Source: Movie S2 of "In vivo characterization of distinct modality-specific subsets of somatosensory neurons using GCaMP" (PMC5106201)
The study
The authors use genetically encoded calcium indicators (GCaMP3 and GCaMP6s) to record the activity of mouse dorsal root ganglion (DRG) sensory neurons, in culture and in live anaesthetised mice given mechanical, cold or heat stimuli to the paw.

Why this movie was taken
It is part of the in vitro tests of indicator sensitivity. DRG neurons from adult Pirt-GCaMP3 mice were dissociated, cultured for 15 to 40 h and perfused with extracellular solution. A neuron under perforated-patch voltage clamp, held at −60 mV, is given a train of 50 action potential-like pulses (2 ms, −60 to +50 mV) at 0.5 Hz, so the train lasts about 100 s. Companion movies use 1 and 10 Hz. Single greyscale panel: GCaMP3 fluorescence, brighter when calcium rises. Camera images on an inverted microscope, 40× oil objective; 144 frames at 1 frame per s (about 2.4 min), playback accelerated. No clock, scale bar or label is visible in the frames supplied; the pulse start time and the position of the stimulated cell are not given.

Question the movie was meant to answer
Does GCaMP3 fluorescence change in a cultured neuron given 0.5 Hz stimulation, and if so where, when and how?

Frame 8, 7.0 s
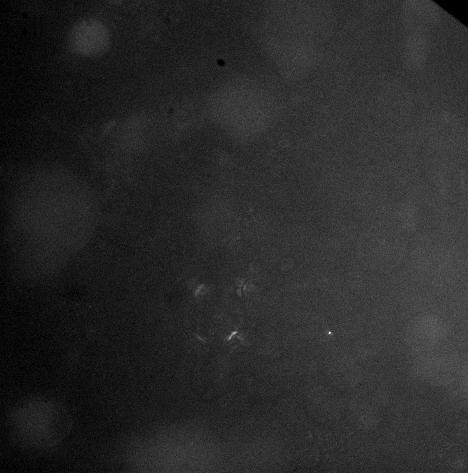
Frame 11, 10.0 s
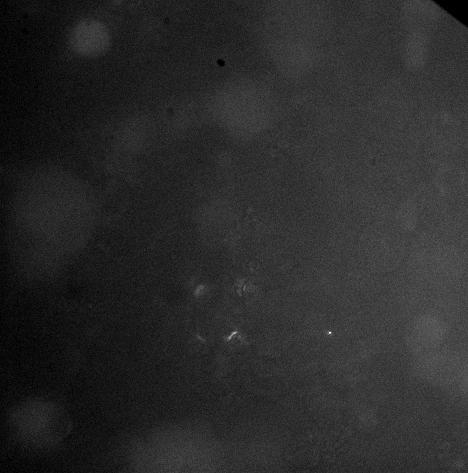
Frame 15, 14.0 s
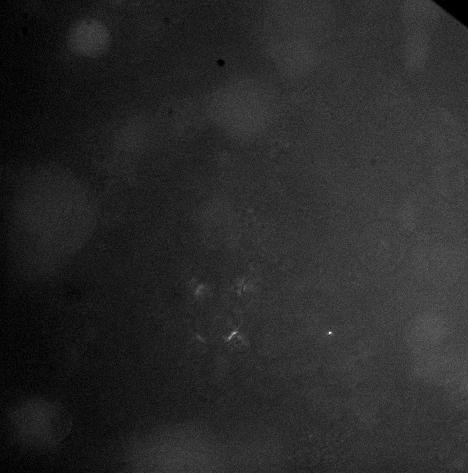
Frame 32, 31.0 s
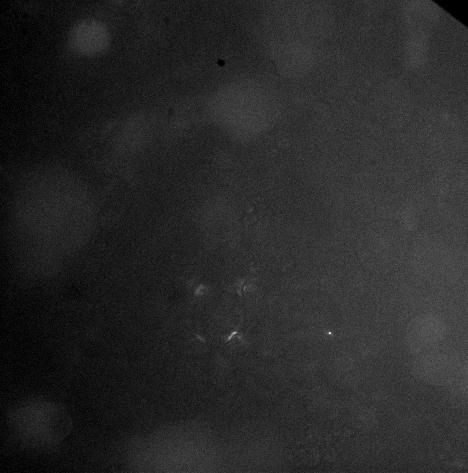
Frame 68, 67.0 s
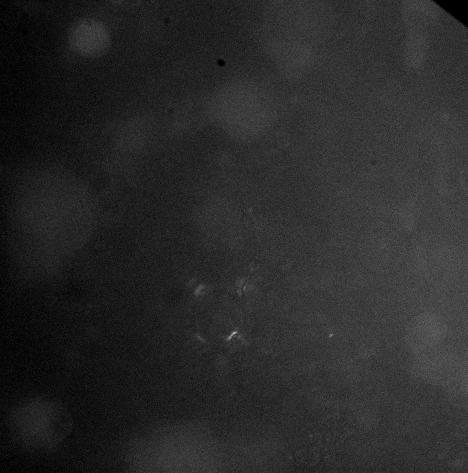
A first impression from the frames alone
Soma build-up is larger and slower than simple addition of its own transients predicts. Seen (values from the notes, haze-diluted): the first soma peaks are about 3 to 5%, later ones climb over about six pulses to about 11%. After the last pulse the signal falls 9, 5, 3, 2, 1% at 1 s steps, so about one third is left after 2 s. Inference: if identical transients with that decay simply added, the plateau peak would be about 1.5 times the first peak and would be nearly reached by the third pulse. The observed gain is roughly two- to three-fold and takes about 10 s. The signal added per pulse therefore seems to grow early in the train. Candidates are cooperative calcium binding by GCaMP3, gradual filling of a slow cell buffer, calcium-induced release from the ER, or facilitation of entry. The companion-movie values in the notes (about 11% at 0.5 Hz against about 35% at 1 Hz) are also more than proportional. Sensor cooperativity is the simplest explanation and would mean the indicator under-reports isolated spikes in the soma. The early peaks are only a few percent, so their error matters.

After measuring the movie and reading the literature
Repeated pulses do not simply add in GCaMP3
In the one cultured mouse sensory neuron filmed, pulsed every 2 s, the cell body's calcium-sensor glow took about 12 s to build up but about 4 s to fade, so the pulses did not simply add; the sensor's known cooperative calcium binding is the likeliest, but untested, reason.

What cannot be tested comes first: the cause. Deciding between the sensor and the cell needs calcium current, a linear dye or store blockers, and the movies show one clamped GCaMP3 neuron. The observation itself can be tested, and it holds.

Observation. This cultured mouse sensory neuron received 50 pulses 2 s apart. Its soma peaks climb 3.5, 5.6, 7.3, 8.5, 9.8, 10.6% and then fall 9.1, 5.0, 3.2, 1.6, 0.8% after the last pulse. The camera slips about 1% against the pulses, swapping peaks between odd and even frames, so I averaged frame pairs and compared two areas that must match in any time-invariant linear system: signal missing during build-up and signal left in the tail. They are 3.5 and 1.0 s (difference 2.5, 95% 2.2-2.8), in the same direction in 18 of 18 ROI choices. Simulated linear cells with the same noise, slip and sag give 0.1-0.3, so the test is sound. The same neuron at 1 Hz repeats it, 5.2 against 1.3 s: 2 of 2 testable trains, 1 neuron.

Explanation. A cooperative sensor reading a simple calcium decay fits 0.5 Hz with chi2/n 1.42, against 4.4-8.6 for one to three linear exponentials. Its free exponent, 3.16, resembles the 3.2 published for purified GCaMP3. Its 0.5 Hz parameters predict a 1 Hz plateau of 35.5%, measured 32.9%; facilitated entry predicts 28.7%. A saturable buffer does no better than linear.

Against it: the exponent ranges 2.6-3.2; the first peak is underestimated; the predicted 1 Hz rise is too quick; the joint fit stays above noise; 10 Hz needs saturation that I did not fit. Growing calcium gain per pulse also beats linear, so it stays open. The attached process looks additive, but its brief transients hardly overlap and cannot separate models.

Source and literature. Fig. 1D plots this trace without comment on build-up. For an in vivo staircase (Fig. 2B) the authors suggest slow GCaMP3 off-kinetics. In this cultured neuron slow kinetics with linear addition would not suffice; I did not test the in vivo cells. Supralinear GCaMP responses are known elsewhere; a DRG study with GCaMP6s described near-linear growth.

Verdict. A real departure from addition, probably ordinary sensor chemistry. If so, isolated pulses were under-reported relative to trains in this soma (inference); nothing wider is claimed.

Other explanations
(a) Calcium gained per pulse grows (store release, entry facilitation): about 20%. FOR: beats linear (chi2/n 2.3-2.56 at 0.5 Hz, 5.0 jointly). AGAINST: worse than the sensor with equal parameters; offset too fast (1.6, 0.5% against 3.2, 1.6%); area 3.3. Not excluded.
(b) Saturable cell buffer with a linear sensor: about 5%. Now fitted: chi2/n 4.8 and 6.3 from two starts, no better than linear. Few starts, one form.
(c) Linear summation by slow sensor off-kinetics, or linear diffusion from shell to core: rejected for this soma by the area test with its controls.
(d) Clearance speeding up: fractional decay equal early and late; fits collapsed to no acceleration. Other forms untested.
(e) Sampling phase, flicker, ROI: against, two-frame means, 18 of 18 ROI choices, free phase and drift in fits, repeat at 1 Hz.
(f) The near-linear process does not argue against the sensor: its transients last about 0.8 s and barely overlap; linear, power and Hill fits tie (3.06-3.35), and facilitation is slightly lower there (2.43).

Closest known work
Nearest: PMC4630588 (opened), purified GCaMP3 Hill coefficient 3.2, Kd 330 nM at 20 C. Same sensor, similar exponent; differs in being titration, not a neuron's pulse train.
PMC12045362 (opened): GCaMP6f, jGCaMP7f, jGCaMP8f in slices; supralinear responses tracking cooperativity (10 pulses about 20-fold one pulse for GCaMP6f), linear beyond 100 ms intervals; cites earlier reports. Same kind of effect; differs in sensor, compartment and interval (2 s here).
PMC5106201 (source, opened): plots the build-up, attributes the in vivo one to slow off-kinetics.
PMC6709205 (opened): GCaMP6s in DRG proprioceptors; trains of 5-100 pulses at 50 Hz described as consistent with linear, which does not support a general claim.
PMC8060029 (opened): no match for the terms searched.
Left as new: only that supralinear build-up occurs at 1-2 s intervals in one DRG soma with GCaMP3, with on/off asymmetry as the evidence.

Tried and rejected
First fits limited clock drift to the wrong sign and misplaced the last pulse; superseded by checks. The soma/process contrast looked like soma-specific biology, but the process cannot separate the models. Trough-to-peak increments mix decay with phase and were not used. The 10 Hz movie was not fitted.

